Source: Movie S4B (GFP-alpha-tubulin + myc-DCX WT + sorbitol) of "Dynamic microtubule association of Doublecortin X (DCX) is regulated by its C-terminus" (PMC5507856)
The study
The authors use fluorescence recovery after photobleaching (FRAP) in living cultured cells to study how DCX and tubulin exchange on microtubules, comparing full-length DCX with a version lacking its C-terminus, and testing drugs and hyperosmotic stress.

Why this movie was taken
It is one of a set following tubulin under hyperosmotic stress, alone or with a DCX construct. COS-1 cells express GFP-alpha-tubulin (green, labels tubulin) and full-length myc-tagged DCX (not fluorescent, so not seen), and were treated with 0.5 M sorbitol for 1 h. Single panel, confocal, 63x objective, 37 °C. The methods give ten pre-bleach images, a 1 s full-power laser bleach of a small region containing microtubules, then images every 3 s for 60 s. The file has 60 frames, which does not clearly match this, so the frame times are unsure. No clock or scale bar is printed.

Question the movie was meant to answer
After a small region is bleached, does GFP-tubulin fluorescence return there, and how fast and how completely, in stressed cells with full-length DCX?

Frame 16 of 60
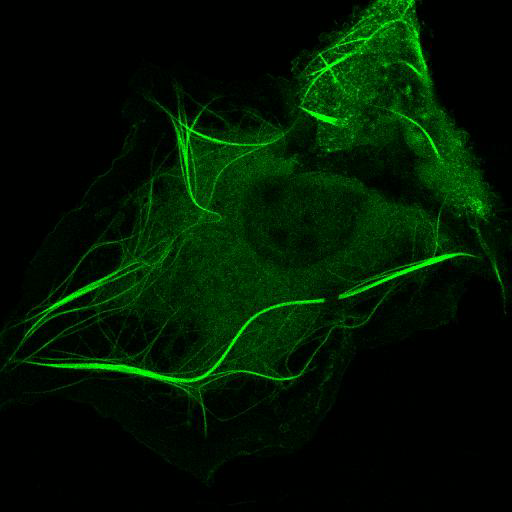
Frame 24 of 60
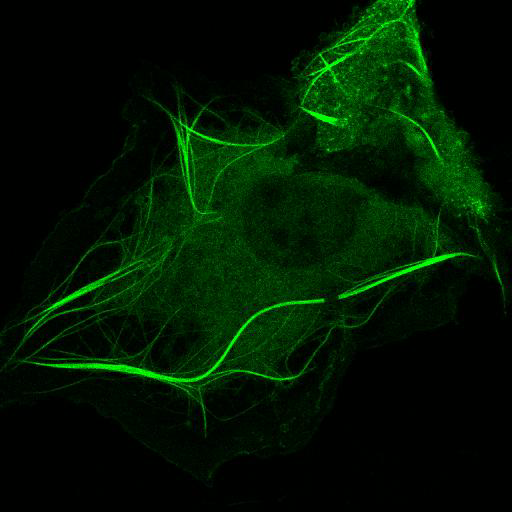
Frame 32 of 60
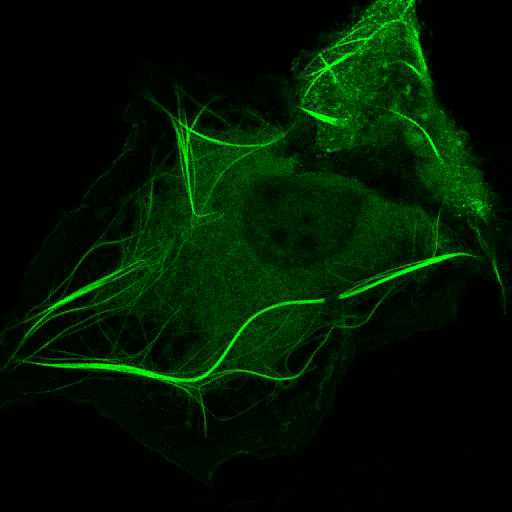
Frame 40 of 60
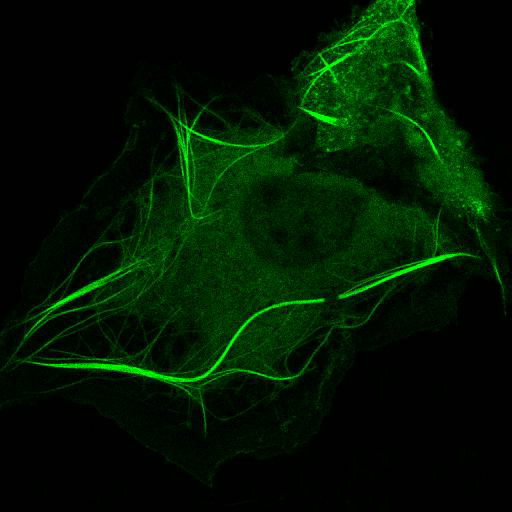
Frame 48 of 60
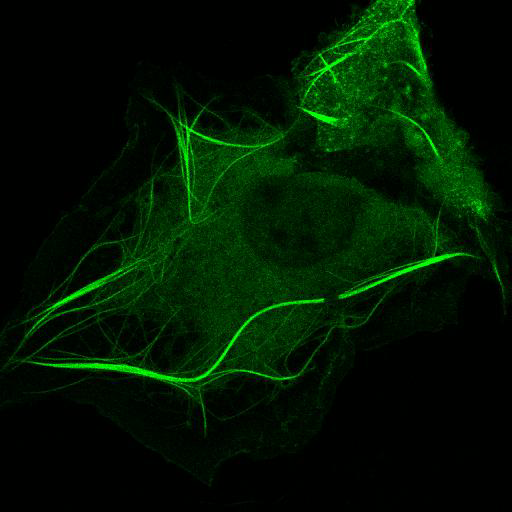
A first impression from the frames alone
A bundle held near both ends buckles sideways, then its bend advances as a tight loop. Seen: up to frame 9 the bundle curves smoothly to a sharp apex beside the nucleus. From about frames 11-26 the apex stays almost in place while an elbow forms upstream and moves away from the nucleus, so the bundle changes from a shallow curve to an L. From about frame 32 the short arm fades and the elbow advances deeper into the cytoplasm as a loop, while the upper part stays put. Inference: an L between the same two ends needs a longer path than a shallow curve. Bundle length was therefore probably fed in by sliding or end growth, or was previously hidden out of plane. This is more specific than a general load: a pinned apex and axial pushing first, then loss of the pin or material drawn round the bend. Known: compressed microtubules buckle in cells. A DCX-type bundle doing this in a hyperosmotic cell, while the bleached bundle stays still, is not explained by the background.

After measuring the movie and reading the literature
Microtubule bundle folds into a tight bend
In one cell stressed with sorbitol, one thick bundle of microtubules changes from a gentle curve to a sharp bend that then creeps along the bundle's line; the shape change is clearly seen, but its cause was not tested.

What could not be tested comes first. The movie has one plane, no bleach mark on the hook, no motor inhibitor and unsure frame times, and the event is one hook in one cell (0 of 5 other movies, of which two have comparable bundles). Cause and mechanism are therefore inferred.

The shape change itself is secure. Drift is at most 0.2 px and no frames repeat. The curved part of the bundle is still in frames 1-9, then moves sideways at about 0.7 px per frame while its upper part stays put. With the apex in place, the traced path grows 11% by frame 25 at constant chord and the elbow sharpens. From about frame 28 the bright arm withdraws and the elbow advances along the line of the upper bundle. The structure is more complex than first described: a hairpin with a return strand, a second thin bundle in sliding contact, and a strand that splays off.

The first reader's mechanism is partly supported. Extra projected length between held points is real to about frame 25. Feeding of the main bundle from above is not supported: its texture stays within 1 px, while imposed shifts are recovered and half-sliding of the main strand would have been seen. Half-sliding in the thin left strand would be missed. Against a pure rearrangement, signal in the hook rises 7%, so import or tilting into focus may contribute. The straightening upper segment fits pulling or elastic recovery as well as compression, so buckling is not shown.

The onset, frame 9-10, nearly coincides with the bleach at 10-11. A sampling switch, a laser effect and chance remain open; the paper's own timings disagree.

A side finding concerns the labels. Fig. 7A and the matching zoom in S1G present this cell as DCX Delta-C and the cell in the Delta-C movie as WT. Corrected recoveries, 0.18 here and 0.065 there, fit the figure. The two movie files look swapped, so the premise of full-length DCX is probably wrong.

Figs 7, 8 and S1 and the sorbitol text report only recovery in the bleached box. The nearest paper opened, PMC4790857, shows single microtubules bending against transient pins that later release. This is best filed as a possible new case of that known kind, in a bundle, with n = 1. Bleach marks on both arms and z-stacks would decide.

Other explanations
1. Elastic straightening after a link to the thin right-hand bundle or return strand gives way, about 22%. For: upper segment and right bundle both straighten, contact slides. Against: does not by itself sharpen the elbow or lengthen the path to a still-fixed apex. No test of link release.
2. Length hidden out of plane tilts into focus, about 20%. For: single plane; hook signal +7%; arm fades. Against: elbow and apex stay sharp to f28. Cannot be tested without z.
3. Growth of polymer ends into the bend, about 8%. For: upper texture would stay still. Against: little bundle tubulin exchange in the bleached gap, though that is another bundle; no advancing end seen.
4. Whole main bundle fed in from above, about 5%. Against: checks.
Timing rivals: onset at f9-10 nearly coincides with the bleach. It may be chance, a switch from fast to slow sampling, or a laser effect about 155 px away. Change summed outside the hook doubles (201 to 401), median patch 1.99 to 2.38; unresolved, so no speed per second is claimed and 'onset' may be only a change of sampling. Drift and duplicate frames are excluded.

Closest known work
PMC4790857 (opened, passages), Transient Pinning and Pulling: the nearest paper opened. Same: GFP-tubulin in living epithelial cells, bends form by transport of contour toward a stationary point, pins last under about a minute, then release. Differs: single growing microtubules tracked with bleach marks, dynein inhibited, no DCX or sorbitol, and bends relax. Left as new: only the description of a similar sequence in one thick bundle, where the elbow advances and the arm shortens.
Not opened, abstracts only: PMC9730755 (kinesin-1 bends microtubule bundles in vitro), PMC11697242 (bending and buckling of microtubules in fibroblasts), PMC3187798 (buckling modes, modelling). Bicek et al. 2009 (PMC2695801) is cited in PMC4790857 and was not opened.

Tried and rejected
Drift, repeated frames: rejected. Feed of the main bundle from above: rejected with shift controls; the control fails for half-sliding in the thin left strand. First 1D kymograph gave zero shift without a control. Arc trace after f38: discarded. Box signal: too noisy, mildly against pure redistribution. Sampling switch: inconclusive; in MOESM4 and MOESM13 the largest step drop is at f3-4, so their frame layout differs. Tail tracking failed. Ten searches of titles and abstracts found no DCX or sorbitol report of bundle elbow motion; older paywalled work on MAP-bundled cells is not covered.

